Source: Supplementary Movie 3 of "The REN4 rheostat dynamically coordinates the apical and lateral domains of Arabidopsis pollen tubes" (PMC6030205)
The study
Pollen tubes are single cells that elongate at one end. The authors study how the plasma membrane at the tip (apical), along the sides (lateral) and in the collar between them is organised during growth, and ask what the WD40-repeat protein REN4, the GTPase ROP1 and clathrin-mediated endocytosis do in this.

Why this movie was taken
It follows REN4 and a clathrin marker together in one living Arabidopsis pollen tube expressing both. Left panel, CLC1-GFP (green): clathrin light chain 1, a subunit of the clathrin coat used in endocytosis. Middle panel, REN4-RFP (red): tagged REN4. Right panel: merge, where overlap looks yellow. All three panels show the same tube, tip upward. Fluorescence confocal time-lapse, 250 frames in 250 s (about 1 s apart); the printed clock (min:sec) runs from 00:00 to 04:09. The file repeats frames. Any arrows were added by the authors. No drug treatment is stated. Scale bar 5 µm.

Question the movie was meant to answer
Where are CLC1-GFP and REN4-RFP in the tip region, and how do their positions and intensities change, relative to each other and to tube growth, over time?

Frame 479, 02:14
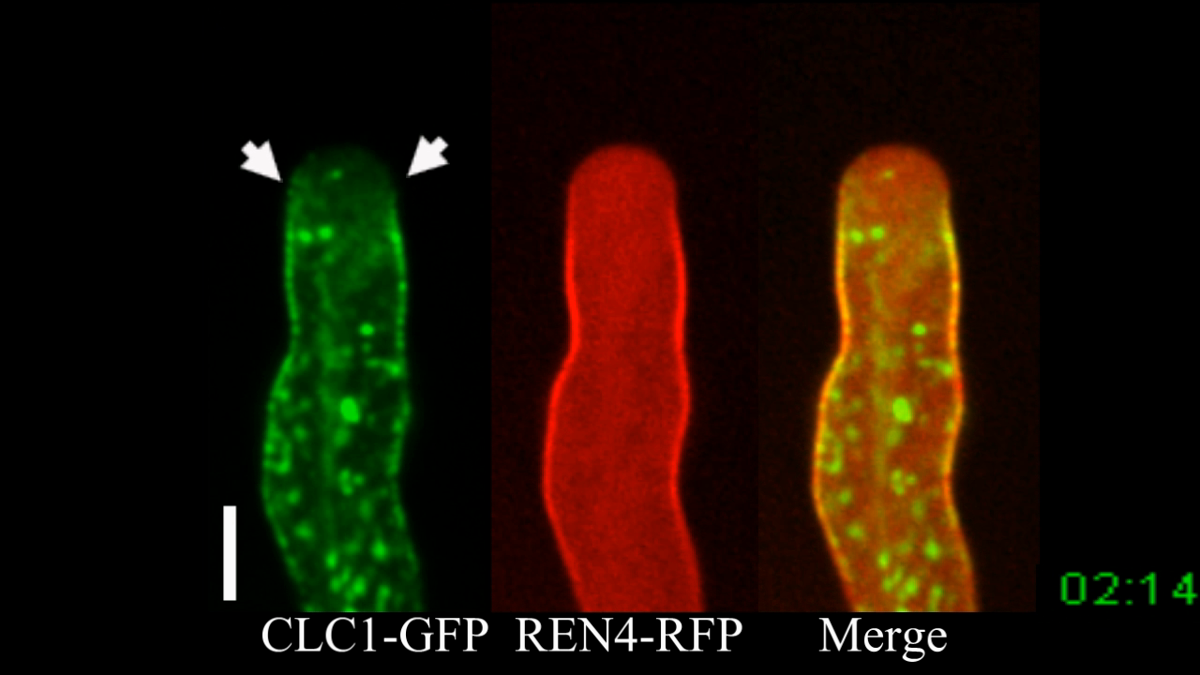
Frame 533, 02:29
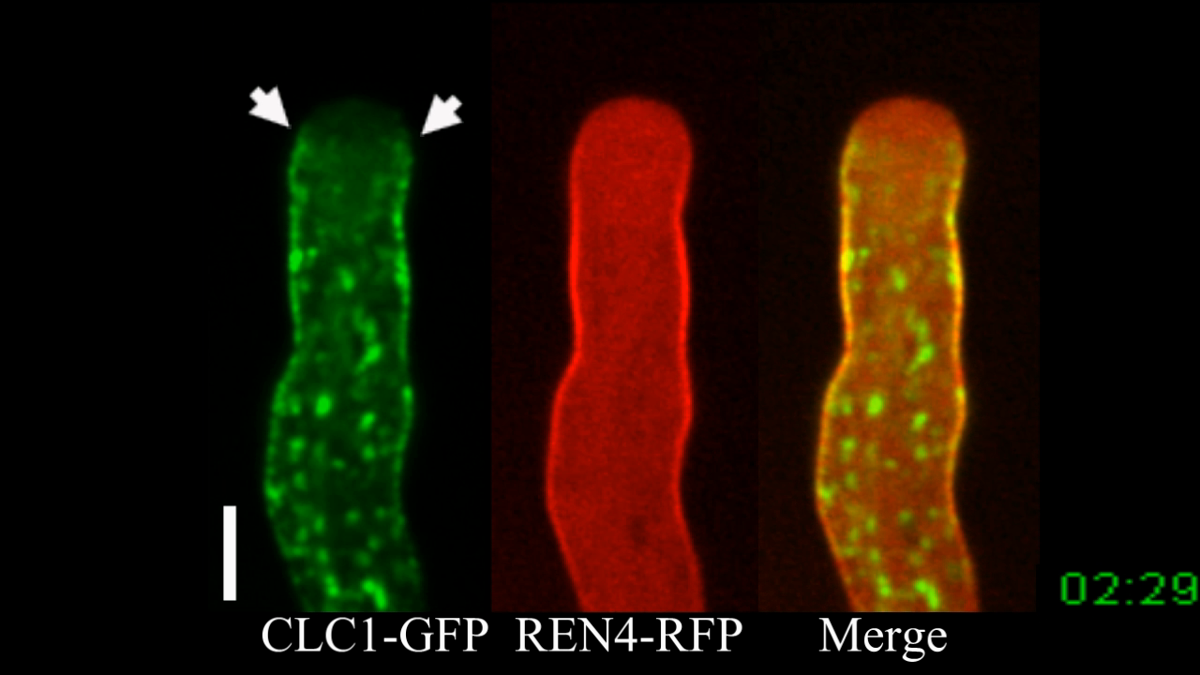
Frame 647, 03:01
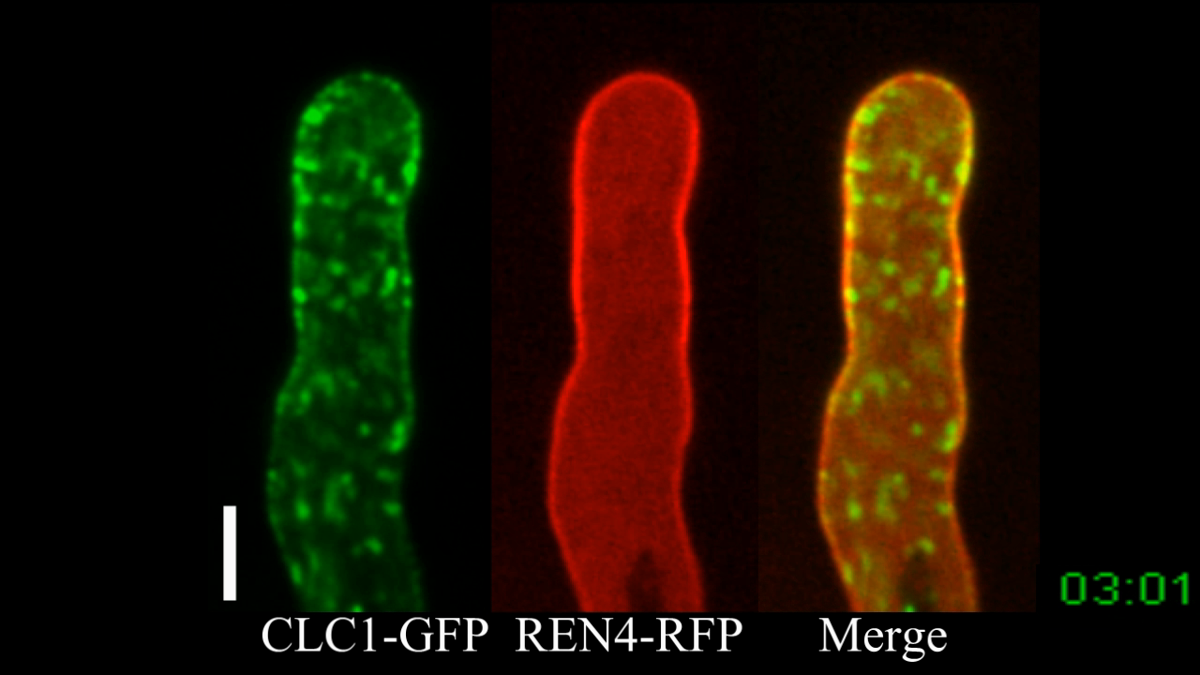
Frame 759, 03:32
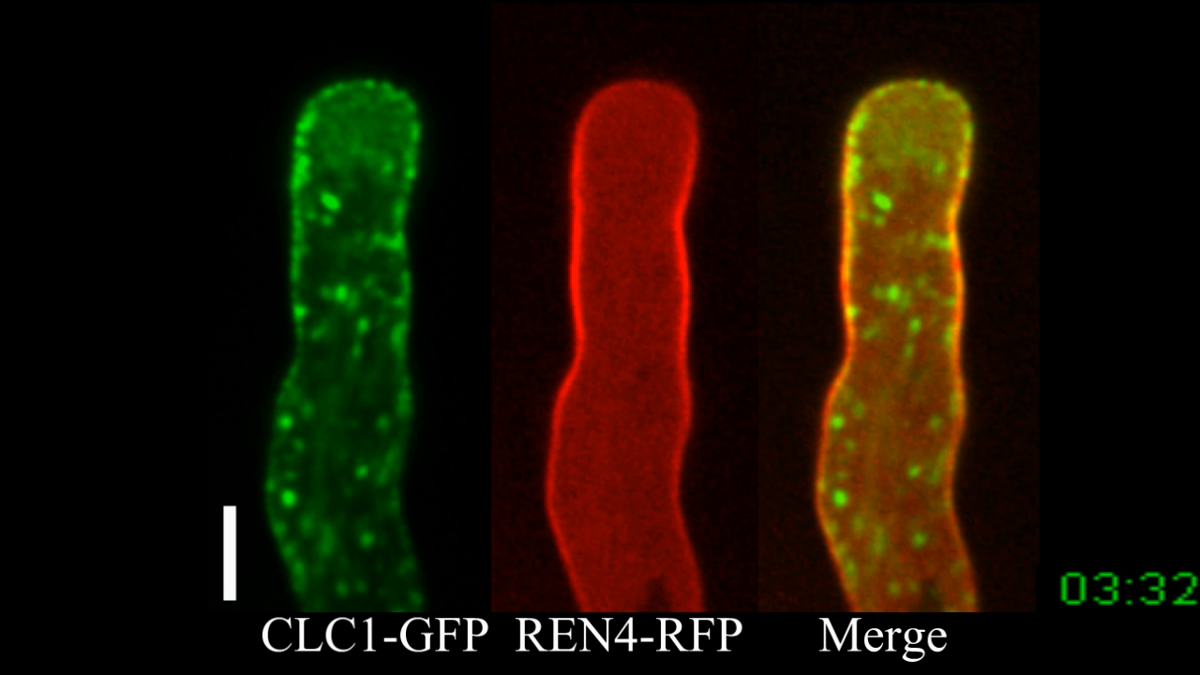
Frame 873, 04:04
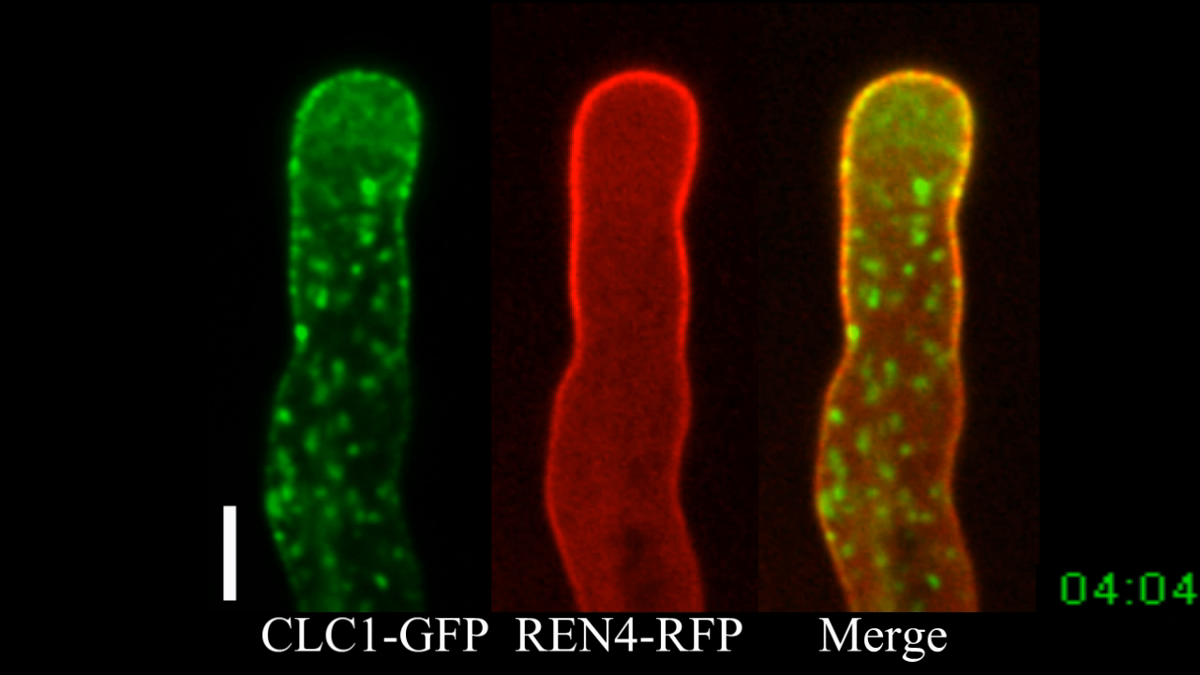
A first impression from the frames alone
REN4 pulses over a stationary apex with no clear matching clathrin rhythm. Seen: after growth stops at about 02:38 the REN4 rim rises and falls repeatedly, for example bright at 02:43, faint at 02:51 and 02:58, bright at 03:01, faint at 03:05, visible at 03:12 and 03:19, faint at 03:32. The one-second notes place crests 5 s apart at first and about 8 s apart later, with falling height. CLC1 fills the dome more steadily. Established: in the same study apical REN4 pulses with a reporter of active ROP1 during slow growth, and arrested Arabidopsis tubes in other work show tip calcium spikes. Inference: a fast upstream oscillator (ROP1, calcium or a lipid) keeps running without net growth and controls REN4 binding, while coats integrate over longer times. REN4 and clathrin would then be separable on the same membrane.

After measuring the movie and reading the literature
REN4 pulses on a just-stalled pollen tube tip
In one pollen tube that had just stopped growing, the protein REN4 came and went on the tip membrane eight times at 5 to 9 second intervals with no clathrin swing of similar size, and in a second, slowly growing tube REN4 pulsed together with a reporter of active ROP1.

Limits first. The comparison with clathrin comes from one tube. It has no neutral membrane marker, calcium sensor, ROP1 reporter or block of endocytosis, and 1 s sampling cannot follow single coats.

When this tube stops elongating at about 157 s, REN4-RFP does not simply return to the apex. It arrives and leaves eight times, with spacing that stretches from 5 to 9 s. After 212 s it climbs steadily. The swing is about 18% of the apical signal and involves the whole dome, some 7 um to either side.

Ordinary artefacts do not account for it. Shank drift is not locked to the pulses, cytosolic red varies by only about 2%, and clathrin spots are no sharper at REN4 crests than at troughs, 4 of 8 pairs each way. The lateral membrane is flat but partly saturated, a weak control. The apex is not quite still: its edge moves about 0.04 um with each pulse in both colours, so a share from membrane movement stays possible.

Clathrin light chain fills the dome progressively. On the REN4 beat it varies by 2-6.5%, with size and sign depending on the measure: a narrow window finds a small in-phase part, while rim brightness is higher at REN4 troughs in 6 of 8 pairs, partly because it is rising anyway. A rhythm 20-30% as large as REN4's would have been plain. So a matching clathrin swing is excluded in this tube; a weak or late response, as endocytosis would give, is not.

Movie 2 repeats the REN4 pulses in a second tube, 16 crests at 6-15 s. There REN4 and the active-ROP1 reporter rise together, 11 of 16 crests coincident and the rest within 1.1 s. REN4 does not trail ROP1, and in fast growth ROP1 signal fluctuates without REN4, so ROP1 as the driver is an inference. Exchange of REN4 with cytosol is also unproven: the apex leads the flanks, which argues against diffusion inward, yet cytosolic REN4 is lowest while the rim is falling, contrary to simple release.

The authors plotted these swings without comment in Fig. 5d and Fig. 3d-e; the text I read covers the slow rise and joint removal. ROP1 oscillation is known. The nearest outside paper opened reports tip calcium spikes in arrested Arabidopsis tubes, starting fast and slowing, mean period 17 s. What remains is a narrow addition: timed REN4 pulses in 2 of 2 tubes, and no clathrin swing to match in 1 of 1. Their cause is open.

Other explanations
1. Focus or section wobble: unlikely as main cause in this tube (15%). CLC1 puncta contrast and edge steepness do not follow REN4. Against this rejection: the edge of both channels moves with REN4, and lateral REN4 is too clipped to be a strong control. Movie 2 alone cannot exclude wobble because both its markers pulse.
2. Drift, bleaching, splice, flicker: excluded as main cause; drift not locked, cytosol 2.2%.
3. Ruffling or membrane area change with tip movement: not tested, no neutral membrane marker. A share is possible; CLC1 is punctate and an imperfect substitute (15%).
4. Clathrin responds weakly or late: not excluded (35%). CLC1 rim higher at troughs in 6 of 8 pairs, partly from its upward trend; own-edge phase 0.67, p=0.11; a narrow window gives the opposite phase, p=0.005.
5. Clathrin turnover removes REN4 at near-constant total CLC1, the paper's hypothesis on a faster clock: not testable at 1 s (30%).
6. Calcium spikes as pacemaker: same regime and slowing, but mean published period 17.2 s against 5-9 s here; not tested.
7. REN4 supply by lateral diffusion: the apex-first order argues against it, but the lag is below one frame and flanks are partly clipped.
Percentages overlap.

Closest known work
PMC6030205 (opened; the source): same movie and traces, slow co-appearance and removal of REN4, active ROP1 and CLC1. Left as new: timing of the fast REN4 pulses, and no CLC1 swing of matching size, in one tube.
PMC5853864, Damineli 2017 (opened in passages), the nearest outside paper: arrested Arabidopsis tubes show tip calcium spikes that begin fast and slow down, mean period 17.2 +/- 5.0 s. Same: fast, slowing tip oscillator at arrest. Differs: calcium only, longer mean period. Left as new: a membrane protein pulsing in this regime.
PMC5698331 (opened in passages): same ROP1 system; cites Hwang 2005, oscillatory ROP activation leading oscillatory growth, which I did not open.
PMC5942846 (opened in passages): states that apical ROP1 activity oscillates through exocytic feedback; no REN4 or clathrin in the passages read.
PMC6158268 (not opened; abstract only): ANTH adaptors recycle ANXUR.

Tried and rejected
- The first phase-fold gave p=0.000 for CLC1 (rim 6.5%; rim contrast 30% of its own small mean, phase 0.56). Its circular-shift null is invalid on a changing record, so the p value was dropped; the amplitudes are kept in the report as evidence against a flat CLC1.
- Focus wobble and stage drift as main cause: tested, not supported.
- REN4 lagging ROP1: not seen in the fast pulses.
- Release of REN4 into cytosol: not supported by the cytosolic phase; conservation not tested.
- Failed runs, repeated with fixes: checks.
- Final check: no calls remained, so no missing test was run.

